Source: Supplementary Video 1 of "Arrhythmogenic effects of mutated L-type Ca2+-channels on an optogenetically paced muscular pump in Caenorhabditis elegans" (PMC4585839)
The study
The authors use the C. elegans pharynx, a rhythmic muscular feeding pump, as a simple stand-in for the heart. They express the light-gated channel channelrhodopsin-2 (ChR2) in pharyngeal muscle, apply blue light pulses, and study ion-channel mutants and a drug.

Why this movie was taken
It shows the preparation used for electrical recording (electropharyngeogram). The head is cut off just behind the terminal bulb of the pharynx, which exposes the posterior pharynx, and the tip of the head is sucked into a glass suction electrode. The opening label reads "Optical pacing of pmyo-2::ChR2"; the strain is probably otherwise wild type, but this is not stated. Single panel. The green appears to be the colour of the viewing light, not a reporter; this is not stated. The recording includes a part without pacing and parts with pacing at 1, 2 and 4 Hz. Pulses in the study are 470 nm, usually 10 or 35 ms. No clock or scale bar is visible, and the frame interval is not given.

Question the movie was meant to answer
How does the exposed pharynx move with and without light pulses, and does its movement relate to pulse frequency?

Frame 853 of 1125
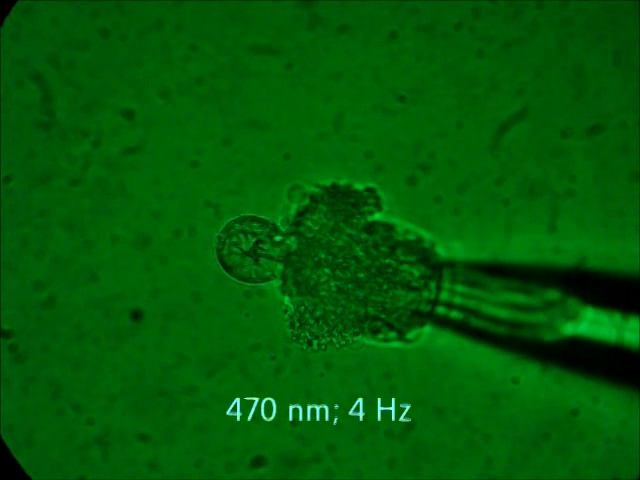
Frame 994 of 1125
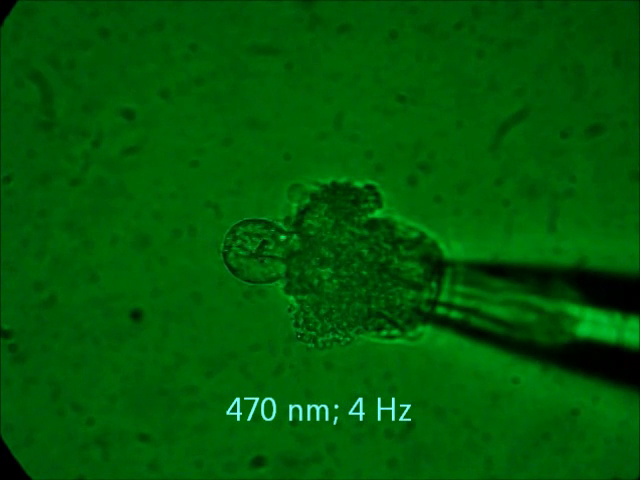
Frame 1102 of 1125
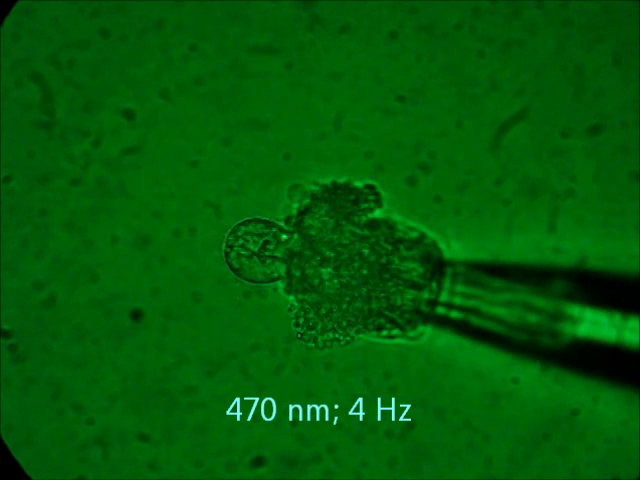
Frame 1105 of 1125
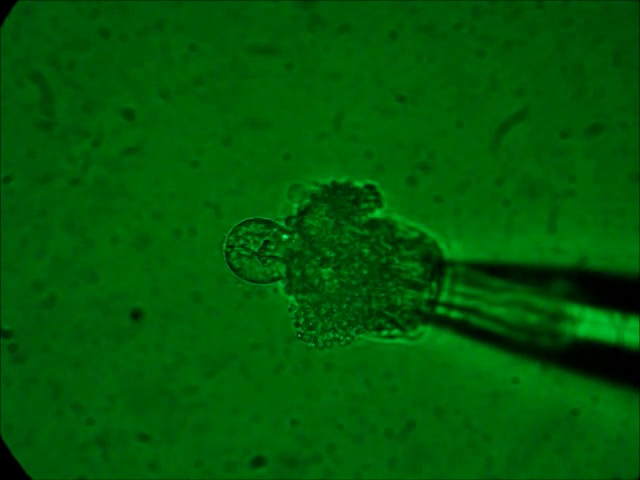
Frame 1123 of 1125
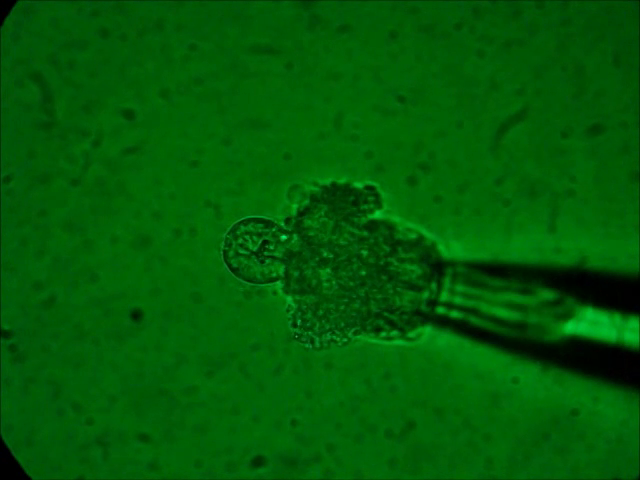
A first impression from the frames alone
One block of about four missed beats at 4 Hz, with the rhythm returning on its original beat. The frames show even strokes up to about 1023, a weak movement near 1027, no full stroke until about 1053, then eight regular strokes. Counting from the first stroke at about 855 with a spacing of about 6.2 frames, beats 1 to 28 and 33 to 40 are present and 29 to 32 are missing. That makes 36 strokes in 40 expected pulses. The grinder stays mostly in its branched resting form during the gap (frame 1026), so this looks like failure to contract rather than one held contraction. It is inference that pulses continued, but the return on the beat favours an outside clock over an internal pacemaker. All four losses fall together, unlike the 2:1 or Wenckebach pattern expected from a simple refractory limit. Full recovery while pulses presumably go on argues against steadily worsening ChR2 desensitisation. A slow process that builds over many beats, such as calcium channel inactivation, lingering potassium conductance or inhibitory pharyngeal neurons (for example M3), could produce one transient block. A brief loss of light is the main alternative.

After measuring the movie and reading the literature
A paced worm pharynx skips about four beats
In one recording, a worm's feeding pump driven by fast light pulses made full strokes on 36 of 40 expected beats, the four missing ones falling together in about one second, and then resumed on the original beat; whether the light kept coming is not known.

Two records would decide this case, the light command and the electropharyngeogram, and neither is available. What follows is what the movie alone can carry.

The terminal bulb is the grinding end of the worm's feeding pump. In this cut-head preparation, blue pulses drive its muscle directly. I asked whether the bulb stopped following late in the 4 Hz train, and whether muscle or light failed.

The gap is real, once, in one preparation. The bulb makes 36 full strokes in 40 slots. Its rhythm of 6.24 frames holds for 28 beats with a scatter of 0.41 frame. A weak movement follows at frame 1027, almost two frames early. The next three slots hold no stroke, and the grinder stays in its dark resting form, although the bulb sits slightly posterior. Strokes return at 1053, within 0.11 frame of the old beat, and end on slot 40. The 1 and 2 Hz trains had 10 of 10 and 20 of 20 strokes. Only alternate frames could be read; aliasing would recur about every 50 frames and does not.

Resuming in phase and ending on count implies that a clock kept running. It does not prove that light reached the muscle, and background brightness carries no usable pulse signal. A brightness step overlaps the onset, but similar steps elsewhere cost no beats. Small movements in the gap sit near the expected phase, yet moving unpaced footage can give almost as much under weak detrending. I put lost capture at about 0.6 and light interruption at about 0.3.

The early weak beat is a clue to an off-beat event in the pharynx, resting on one or two sampled frames. Head movement is a second clue that cuts both ways: all four losses fall in one movement episode and none of 25 stiller slots was lost, but 11 of 15 moving slots kept full strokes. Calcium channels, potassium conductance and M3 inhibition are untested.

The paper does not mention this gap. Its cut-head wild type shows no visible deviation at 4 Hz (Fig. 5c), and Fig. 2c loses lock only at 6 Hz. Intact wild type, however, left the pacing rate about 10% of the time, mostly by pumping slower (Fig. 7). Missed pumps and stops are the paper's main mutant phenotype, and a follow-up reports them for calcium-store mutants. Figs 4 and 8 were read only in text.

This is a single unreplicated case of a known kind, loss of capture during fast pacing, with its timing measured and its cause open.

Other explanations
1. Light loss (gated, blocked or off target) while the clock ran: about 0.3. For: abrupt onset, full recovery, brightness step overlapping onset; head movement might also change illumination of the pharynx. Against: similar brightness steps near 130, 230, 530, 885, 955 and 1100 without lost beats; the early weak beat.
2. Tracking, focus, splice or aliasing artefact: under 0.05. Direct frames and independent measures agree.
3. One prolonged or partial tonic contraction: about 0.05. The grinder looks resting, but the bulb outline sits up to 3 px posterior, so it is not fully excluded.
4. Steady ChR2 desensitisation or a plain refractory limit: low. The losses form one block, recover while pulses presumably continue, and show no 2:1 pattern.
5. M3 or other inhibitory neurons as trigger: untestable here. In the paper unc-13 did not change pump duration at 1 Hz, and silencing cholinergic (not glutamatergic) neurons did not change the 4 Hz rate; this weakens but does not test M3.

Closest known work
Nearest: PMC4585839 (source, opened). Same preparation; reports missed pumps, 2:1 or 3:1 following and return to pace, mainly in egl-19 mutants, and about 10% wild-type deviation in intact worms. Left as new: only one example in a cut head at 4 Hz in which losses form a single block, start with an early weak beat and end on the original phase.
PMC5727474 (opened): csq-1 and unc-68 mutants miss pumps, halve their rate or stop at 3.7 Hz; wild type follows faithfully. Differs: mutants, progressive failure.
PMC8990320 (opened by keyword, one passage returned): CPVT alleles with reduced ability to follow pacing.
PMC4791602 (opened in part): direct muscle stimulation with neurons silenced gives prolonged terminal bulb contractions; here the bulb looks resting.
PMC5760098 (opened in part): silencing body wall muscle inhibits natural pumping through I1 neurons and dense-core vesicles.
PMC12125632 (opened in part): body wall contraction lowers pumping under organophosphate.

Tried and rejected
Reading the LED from background brightness: no usable 4 Hz signal.
Bright-spot and edge trackers of a check: clamped or jumped; replaced by template matching.
Head movement as a sufficient cause: rejected (11 of 15 moving slots captured). As a contributing cause: not rejected (0 of 25 stiller slots lost).
Brightness step as cause: other steps without lost beats.
Residual twitches as proof of continued pulses: not accepted.
Even frames: could not be obtained.

